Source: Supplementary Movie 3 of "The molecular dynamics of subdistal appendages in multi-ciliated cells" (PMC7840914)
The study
The authors examine the scaffold protein ANKS1A in multi-ciliated ependymal cells, which line the brain ventricles and bear motile cilia, using knockout mice, super-resolution and electron microscopy, and flow assays, plus Xenopus embryos.

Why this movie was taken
It is a flow assay after ANKS1A deletion in young adult mice. Tamoxifen was given five times, daily from P30 to P35; lateral walls of the lateral ventricle were dissected live at P42. Fluorescent microbeads (green, 2 µm) were released onto the surface from a glass micropipette and filmed with a fluorescence dissection microscope at 1.4 frames per second. Left panel: control (ANKS1A f/+; ROSA +/fSTOP; ANKS1A-CreER). Right: iKO (inducible knockout, ANKS1A f/f, same other alleles). AD marks the anterior-dorsal region. Each panel has its own clock, 0 to about 25, apparently seconds (unit not printed). No scale bar is visible. The tissue may also carry a YFP reporter; the paper does not say whether it is visible here.

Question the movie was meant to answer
How do beads move over the ventricle wall in control and iKO tissue, in path and in speed?

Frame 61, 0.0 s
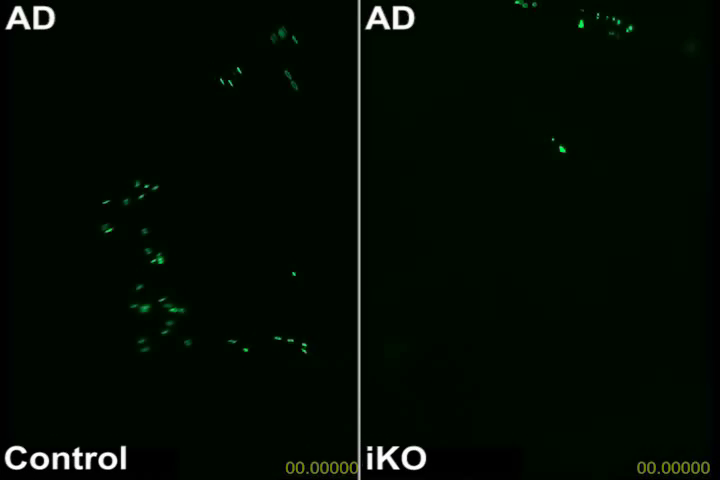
The tissue is the lateral wall of a mouse lateral ventricle, an ependymal sheet of multi-ciliated cells. Each cell bears a tuft of motile cilia whose basal bodies carry basal feet, the appendages related to subdistal appendages. From other work, basal feet point along the effective stroke and anchor microtubules that help align and space the basal bodies. When cilia align within and between cells, their beats add up to a directed current that moves cerebrospinal fluid. Beads carried just above the wall report that current. The experiment asks whether removing the scaffold ANKS1A after the cilia have largely matured weakens or misdirects this transport.

In the control, the ependyma already holds many beads, most of them elongated, with an axis that shifts from steep near the upper group to nearly horizontal along the lower one. If these beads are moving, their axes would trace a curving stream. If they are stuck, they say nothing about flow, and one exposure cannot tell which. In the iKO, the few beads are mostly compact and sit in an arc near the dorsal edge, with a small clump further in. Bead number, clumping, release timing and height above the cilia may all differ between the tissues, so this difference is no evidence of a defect.

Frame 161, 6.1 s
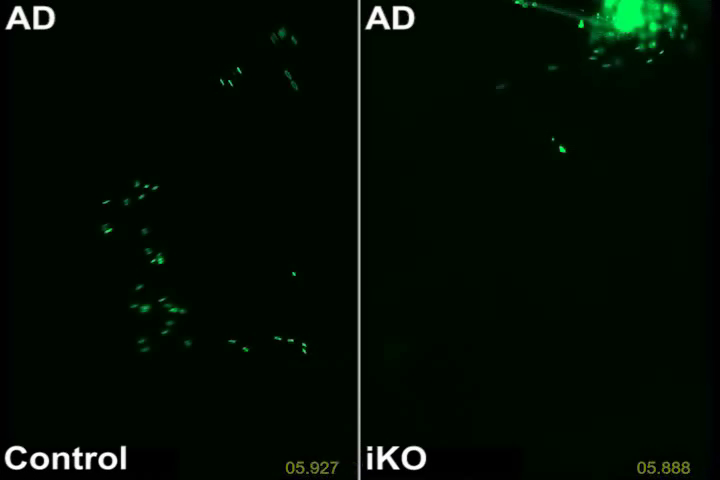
The ependyma has not yet transported any bead in the control: every bead keeps its position for nearly 6 s on the panel's clock, so the elongated beads are not passing through and do not show a current. They are probably stuck to the surface. Some may be caught in ciliary tufts and swung back and forth during each exposure, so their streaks could trace a local beat axis, though bead doublets or defocus could also elongate them. The iKO's dorsal arc and isolated pair stay put too, so their stillness is no sign of slow flow.

The iKO assay proper begins between about 4.4 and 5.2 s, when a dense bead cloud appears at the dorsal edge, evidently the pipette release. By 5.9 s a line of beads feeds the cloud from its anterior-dorsal side, so the pipette probably points posteriorly and the cloud swells that way. Yet short streaks fringe the cloud ventrally, and two faint beads already lie well to its anterior side. They have moved against the jet, which makes ciliary flow the likelier carrier, although fluid pushed outward by the injection could help at first.

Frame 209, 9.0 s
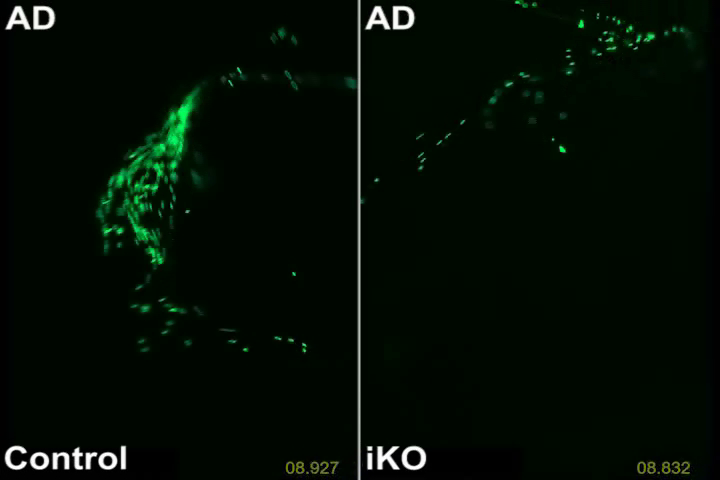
The control ependyma now carries a released bead cloud in a coordinated current. After release between about 5.9 and 6.7 s, nearly the whole cloud sweeps anteriorly and ventrally, fans out and then bends ventrally. The feed line enters from the posterior side, so the jet pushes beads anteriorly at first, but it does not explain the bend, and the front keeps advancing at roughly the same pace well beyond the release site. Ciliary beating probably sustains it. A few faint leaders already curve posteriorly along the ventral row of stuck beads, whose streaks share that axis. That fits aligned beat there, but some stuck beads near the release lie across the stream, weakening my beat-axis idea.

The iKO ependyma also moves beads: a thin file travels anteriorly and somewhat ventrally, away from a jet that points posteriorly. Its leader crosses the middle of the field as fast as the control's front, then slows sharply near the anterior margin, from the first step to about a fifth of it within four exposures. Many released beads linger dorsally, beside an arc that was stuck there from the start. Locally weaker ciliary drive after ANKS1A loss could explain the slowing, but so could a normal turning zone, bead height or the different release site.

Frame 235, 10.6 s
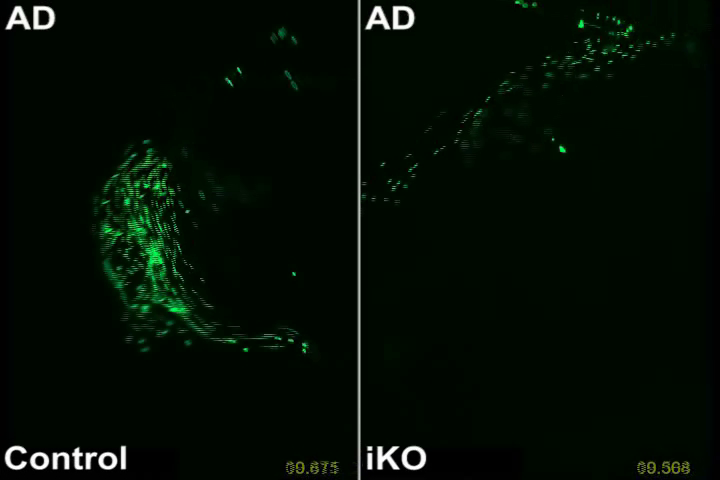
The control ependyma keeps the beads moving after their supply has ended, the best sign so far that its cilia drive this current. The cloud's tail has left the release site and the faint line of beads feeding it is gone. Yet the whole group travels ventrally and its leading beads turn posteriorly along the ventral row, with long streaks and no obvious slowing. A spent jet should fade quickly and would not steer beads around such a bend. The route also matches the one known for this wall, anteriorly along the dorsal corridor, ventrally at the anterior horn, then ventro-posteriorly toward the foramen of Monro (PMC11870595). A few blurred beads split off just past the release and drift posteriorly, so flow above the focal plane may take a shorter way round.

The iKO ependyma also still transports beads: the file extends anteriorly and ventrally, and more released beads join it from the dorsal side. Beads near the anterior margin shift much less between exposures than the control's leaders and begin to turn ventrally. That is consistent with weaker local drive if magnifications match, but the release sites differ. This frame interleaves two exposures, so its doubled beads do not mean greater recruitment.

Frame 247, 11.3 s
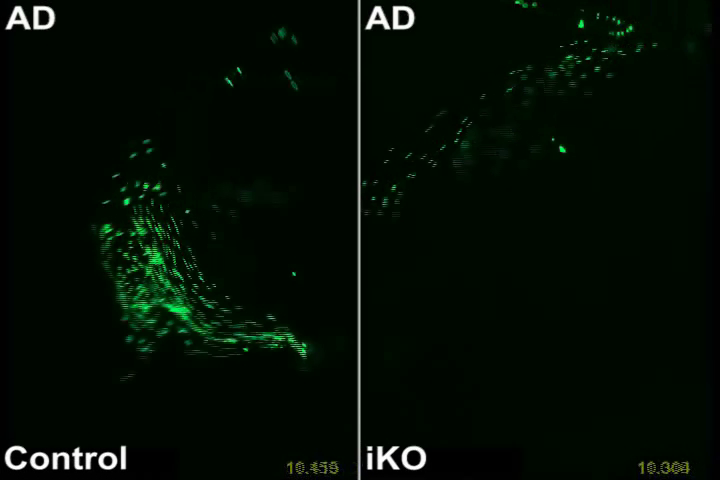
The control ependyma keeps funnelling beads around the ventral bend, so its current now links two stretches running in different directions. The main cloud thins dorsally, while a denser, narrower stream runs posteriorly along the ventral row. The first beads crossed that row without slowing much after the bend, so the ventral lane probably lies over well-aligned cilia. Beads on the anterior flank look shorter and blurrier, perhaps because they ride higher or move more slowly. At the row's posterior end beads crowd and seem to veer ventrally, perhaps a local change in flow or the end of the focused surface. A few also stray ventrally past the bend, and others hang back dorsally, perhaps slowed or stuck.

The iKO ependyma still moves beads along its anterior-ventral path. Near the field's anterior edge they now turn to run mostly ventrally, in short steps, so this path bends as well, but some of it may lie out of view. Many released beads are still on the dorsal part of the path. That remains compatible with weaker drive, but this is only about one exposure step, with two exposures blended.

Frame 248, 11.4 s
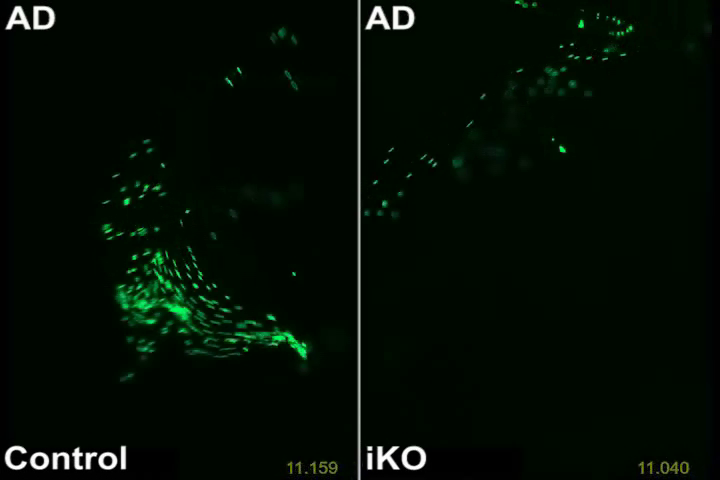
The control ependyma keeps emptying the dorsal stretch of its current into the ventral bend, and the cloud is compacting there. Its trailing edge has moved clearly ventrally, and streaks on the inner side of the bend rotate smoothly from ventral to posterior. Neighbouring cells probably pass beads along with gradually turning effective strokes, although the chamber's shape could also steer them. The anterior flank also moves ventrally, so its blurrier beads are not simply stalled. Most of the dorsal stragglers hold position, so they are probably stuck rather than slowly transported. The crowd at the posterior end persists, consistent with beads piling up or passing out of focus.

The iKO ependyma's file is sparser than the blended frame suggested. Short streaks still follow the anterior-ventral path, so transport persists. At the anterior margin the beads have slowed, with steps about half as long as those further back on the path, and they head almost straight ventrally. The broad, dim discs behind them show that other beads ride out of focus. Weaker drive after ANKS1A loss is one explanation, but beads may also slow normally where the current turns.

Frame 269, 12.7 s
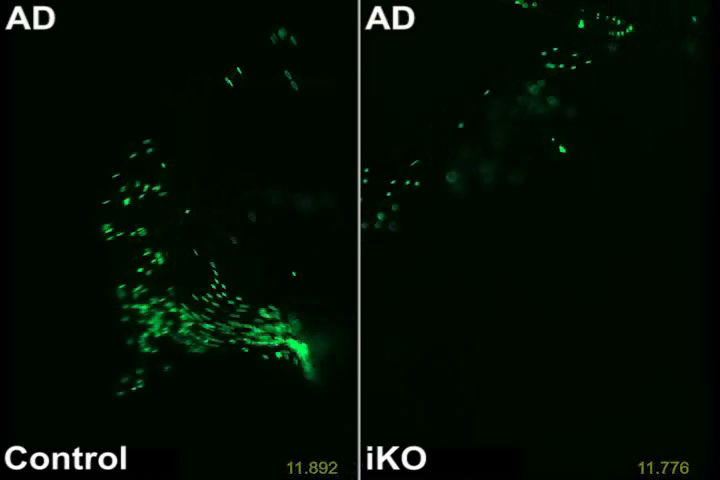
The control ependyma keeps carrying beads out of the bend and posteriorly, and the anterior flank drains in part, leaving many of its beads behind. At the posterior end the crowd is denser and turns further ventrally, with haze beyond it, so beads are probably leaving the focal plane there, perhaps where the wall falls away ventro-posteriorly. A small group also moves ventrally past the bend, so the current splits slightly. The beads that stay at the bend as the cloud clears are probably stuck.

The iKO ependyma still transports beads anteriorly and ventrally. The dorsal arc, there since the start, has not moved, whereas beads just below it advance. Mid-file beads, as best I can match them, shift about as far as the control's trailing beads, but those near the anterior margin creep ventrally in shorter steps. Any slowing therefore looks local, and unequal bead heights or magnification could still account for it.

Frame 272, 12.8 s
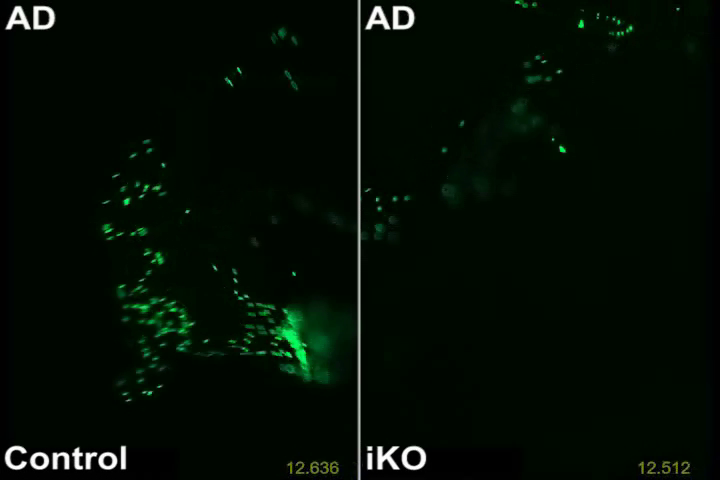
The control ependyma has nearly cleared the mobile beads from the ventral bend, and a gap opens as the cloud's tail runs posteriorly. Many beads hold position at the bend, so they are stuck there. Beads joining from the inner side take shorter steps than the tail appears to, which suggests the fastest lane lies along the row. Blurred beads dorsal to it also drift posteriorly, so the current probably extends above the focal plane. The crowd spreads along an oblique line with growing haze beyond, supporting loss of focus past a tissue edge.

The iKO ependyma still transports beads: its dorsal group advances anteriorly and ventrally, and mid-file beads make long steps. At the anterior margin beads turn ventrally in much shorter steps, even sharply focused ones, so defocus alone seems a weaker explanation. ANKS1A loss has not abolished directed flow; the slowing could be locally weaker ciliary drive or normal regional variation, since the control was sampled along a different path.

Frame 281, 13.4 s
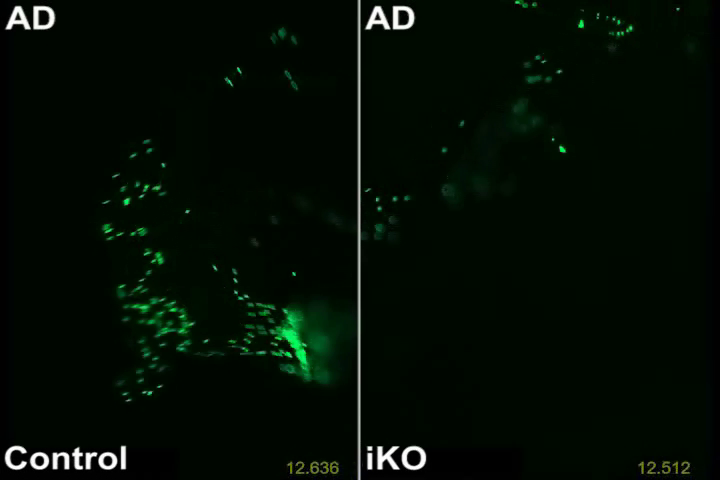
Neither ependymal sheet can be seen to do anything new here, because both panels still show the exposure from the last note: their clocks stay at 12.636 and 12.512 and every bead holds its place. The pause therefore says nothing about stalled cilia in the control or the iKO.

The sampling also limits what this assay can reveal about ANKS1A. Ependymal cilia typically beat many times per second in other work, whereas exposures here come about 0.7 s apart, so bead steps report the net push of many strokes from many cells. A shorter step could come from slower beating, poorer alignment of cilia or a bead riding higher, and the movie cannot separate these. Stuck control beads are elongated too, so the length of a streak is a poor guide to speed; displacement between exposures is the safer measure.

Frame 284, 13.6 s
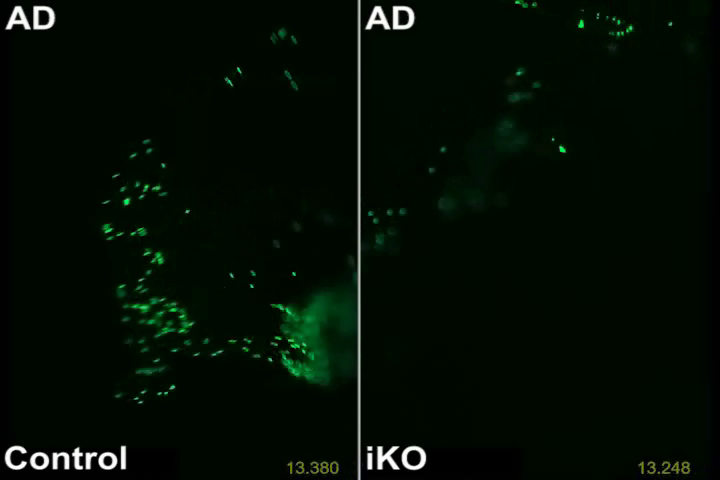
The control ependyma finishes moving the main bead pulse along the ventral row. The cloud's tail has run posteriorly into the crowd, leaving only scattered beads behind, and the dense oblique line has broken up into a broad haze. Much of the pulse has probably left the focal plane past the tissue edge, on the ventro-posterior side where this current is expected to leave toward the foramen of Monro (PMC11870595), although many beads are still in focus along the haze's anterior and ventral borders. The sparse beads past the bend now shift posteriorly in shorter steps, so the current there seems slower or less direct. Beads at the bend still hold position, confirming they are stuck.

The iKO ependyma still drives the same anterior-ventral path, but steps shrink along it: the trailing mid-file bead moves farthest, the one ahead of it about three-quarters as far, and the margin beads about half as far, turning ventrally. Blurred discs near the margin also slow, so bead height alone is a poorer explanation. Locally weak drive, normal regional variation or the chamber edge all remain possible. A lone dorsal-posterior bead also drifts ventrally, so transport is not confined to the file.

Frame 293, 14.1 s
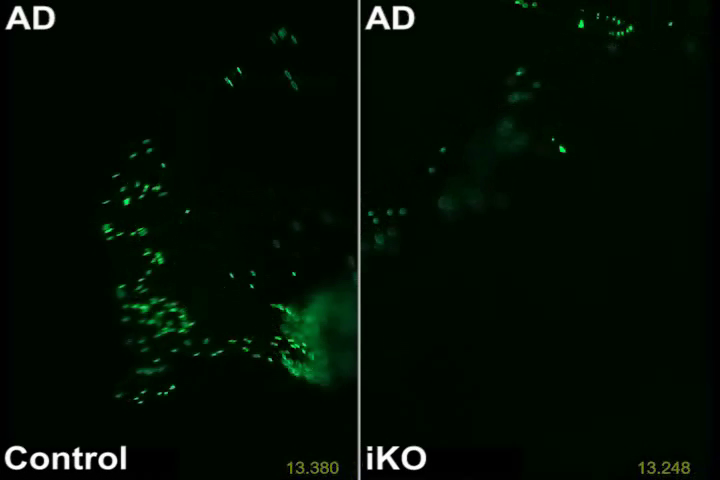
Neither ependymal sheet shows any new transport, because both panels still hold the exposure described in the last note: their clocks stay at 13.380 and 13.248 and every bead keeps its place. The pause says nothing about ciliary beating in either genotype. The beads still in focus along the borders of the control's haze could be late arrivals or stuck, and a held exposure cannot tell which.

The design also bears on the iKO's uneven bead steps. Tamoxifen-driven deletion is often mosaic in other tissues, and existing ANKS1A protein may take days to turn over, so within a week or so of the last dose some cells could still have the scaffold. Patchy loss could probably give locally weak drive within a preserved path, but nothing here shows which cells recombined. Control cells can also lose one ANKS1A copy, so they are not necessarily fully wild-type.

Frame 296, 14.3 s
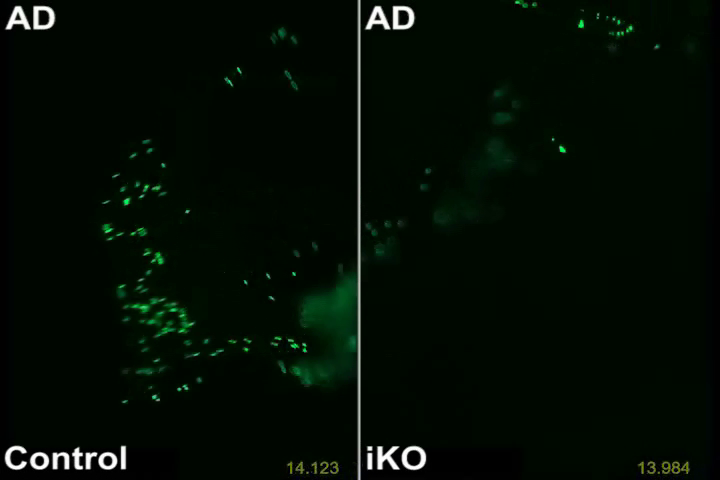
The control ependyma is clearing the last of the pulse from the end of the ventral row. Most of the focused beads on the haze's borders have moved on and blurred, and a compact group in the row holds its place. That settles the earlier doubt: the borders were mostly mobile and only this group is stuck. A dark gap now divides the haze into dorsal and ventral lobes. Flow probably diverges there, beyond any well-aligned ciliary lane, though sparse bead supply could leave the same gap. Stragglers dorsal to the row still drift posteriorly and ventrally, as do blurred beads above them, so transport outlasts the pulse.

The iKO ependyma still drives directed flow. Its dorsal group and the lone posterior bead advance anteriorly and ventrally in steps at least as long as those of the control stragglers, while margin beads creep ventrally about half as far. Speed therefore varies with location in both tissues, so these late steps do not establish a general slowing after ANKS1A loss. The dorsal group blurs without stalling, so bead height is changing too.

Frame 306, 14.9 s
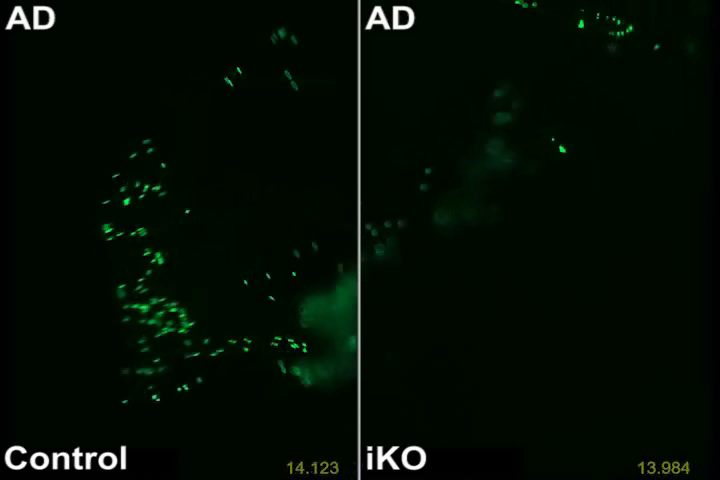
Neither ependymal sheet shows any new transport, because both panels still hold the exposure described in the last note: their clocks stay at 14.123 and 13.984 and every bead, blurred or sharp, keeps its place. The stillness says nothing about ciliary beating in the control or the iKO.

The held exposure does show what the iKO has kept. Its beads still lie along one anterior-ventral band rather than scattering, so the mutant cilia probably still share a broad direction. In other work, ependymal polarity is set up largely during early postnatal maturation, well before deletion at P30, so ANKS1A loss afterwards might loosen basal-body anchoring or alignment without erasing the tissue-wide direction. That would tend to cost speed more than path. It remains a guess, since basal feet cannot be seen here and residual ANKS1A could also preserve the path.

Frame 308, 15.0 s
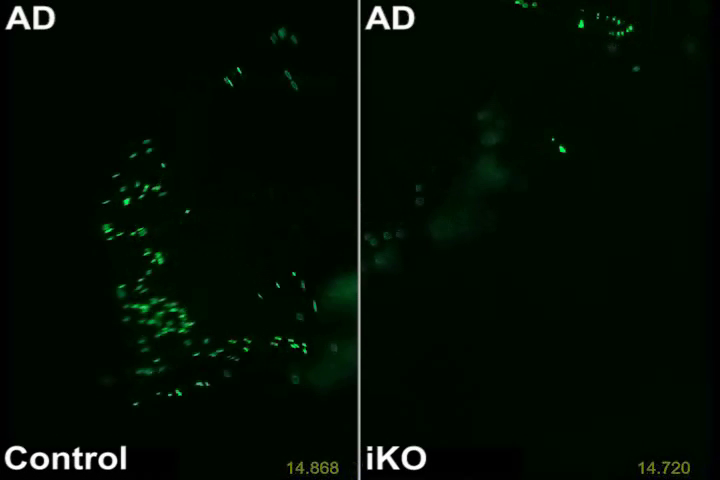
The control ependyma still drives flow after the pulse has gone. Beads ventral to the bend speed up as they head posteriorly: the most anterior one moves least, the next about twice as far, and the one nearest the row farthest. Beads probably enter a stronger ciliary lane there, so my earlier reading of this stream as simply slow was incomplete. Dorsal to the row, stragglers still run posteriorly and ventrally, though one stays put and is probably stuck. The haze thins and retreats posteriorly, as expected of departing beads.

The iKO ependyma shows the opposite gradient: the lone posterior bead and dorsal group make long anterior-ventral steps, mid-file beads shorter ones, and margin beads less than half as far, almost straight ventrally. Since the control's outermost bead is similarly slow, the iKO margin could be an ordinary turning zone rather than a site of ANKS1A-dependent failure. Whether these beads speed up again will be a better test.

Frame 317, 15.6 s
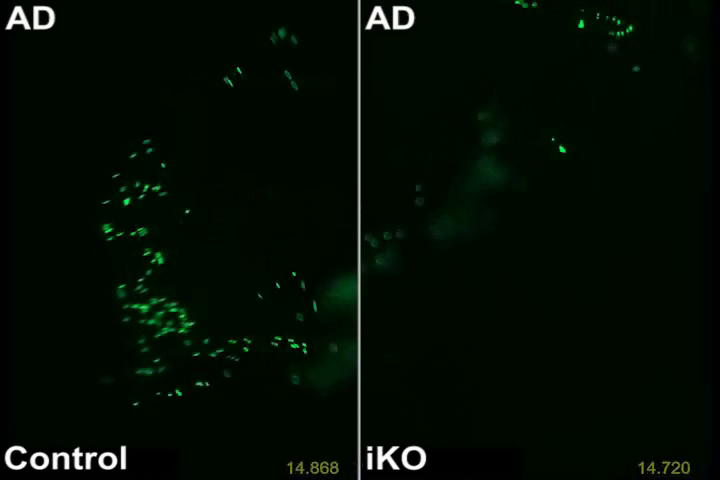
Neither ependymal sheet shows any new transport, because both panels still hold the exposure described in the last note: their clocks stay at 14.868 and 14.720 and every bead keeps its place. The stillness says nothing about ciliary beating, and whether the iKO margin beads speed up again remains untested.

The held exposure does show that the two tissues are now being sampled unequally. Several control stragglers near the ventral row are sharp, whereas nearly all the mobile iKO beads are blurred discs or haze, so they lie off the focal plane. Cilia push fluid hardest near their tips, and the flow they drive generally weakens with height. If the iKO beads ride higher, they would under-report ciliary drive; if the wall instead curves away from focus, they might not. Any late speed difference therefore cannot be assigned to ANKS1A loss alone.

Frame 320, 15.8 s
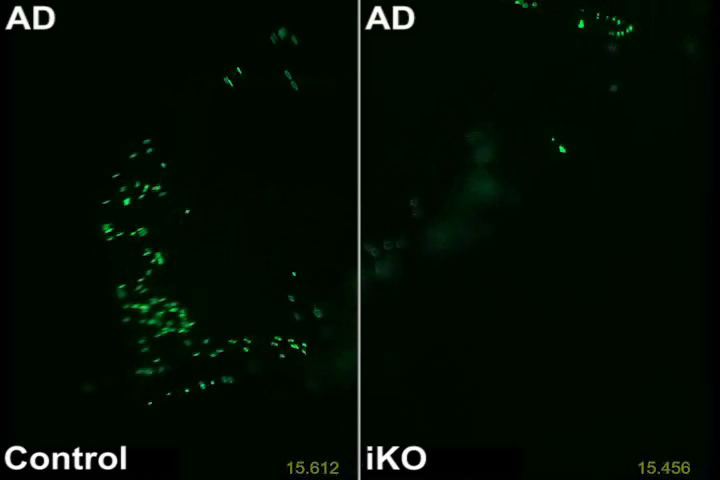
The control ependyma clears most of the remaining pulse while still speeding beads along its ventral lane. The dorsal lobe of haze is gone and the ventral lobe is faint, as expected of beads leaving the field or focal plane. In the file ventral to the bend, the most anterior bead moves least, while those nearing the row move roughly one and a half times as far. A bead that was streaking along the ventral edge of the row has probably run to the row's posterior end, the longest control step here. The ventral lane thus still drives beads fastest. One very dim bead instead drifts anteriorly and ventrally, perhaps higher in the fluid or outside the lane.

The iKO ependyma gives a first answer to my test: its margin beads have not sped up. They creep nearly straight ventrally, about a third as far as the lone posterior bead, whose step matches the faster beads in the control's ventral file. In the study's separate wild-type assay, beads also slow where the current turns at the anterior side, but then run on ventro-posteriorly, so slowing alone need not mean ANKS1A loss. Local weakness remains possible, but margin beads are fading from focus, and a normal turning zone or the chamber edge could slow them too.

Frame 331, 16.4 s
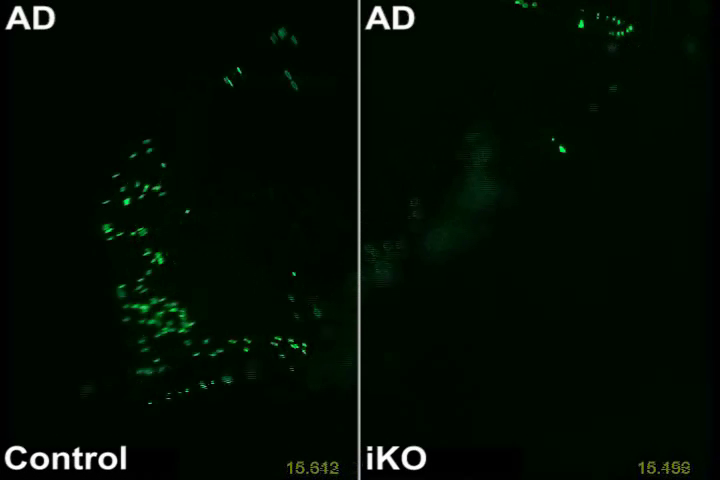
The control ependyma still carries late beads posteriorly along its ventral side. The bead that reached the row's posterior end in the previous step now moves on posteriorly and ventrally, in a much shorter step. It slows where the row ends, so the fast lane probably ends there too, while the row's stuck beads stay put around it. The leading blurred bead in the file ventral to the bend appears to take a somewhat longer posterior step, consistent with the faster ciliary lane there. The sharp bead dorsal to the row has held still since the start and is stuck.

The iKO ependyma also still transports beads: the lone posterior bead makes another long anterior-ventral step, longer than the clearest control steps here, though height and magnification may differ. Margin beads shift so little that old and new positions largely overlap, so they have still not sped up. Flow thus remains directed but regionally uneven after ANKS1A loss. This is only one exposure step, seen blended with the last, so doubled beads are not new arrivals.

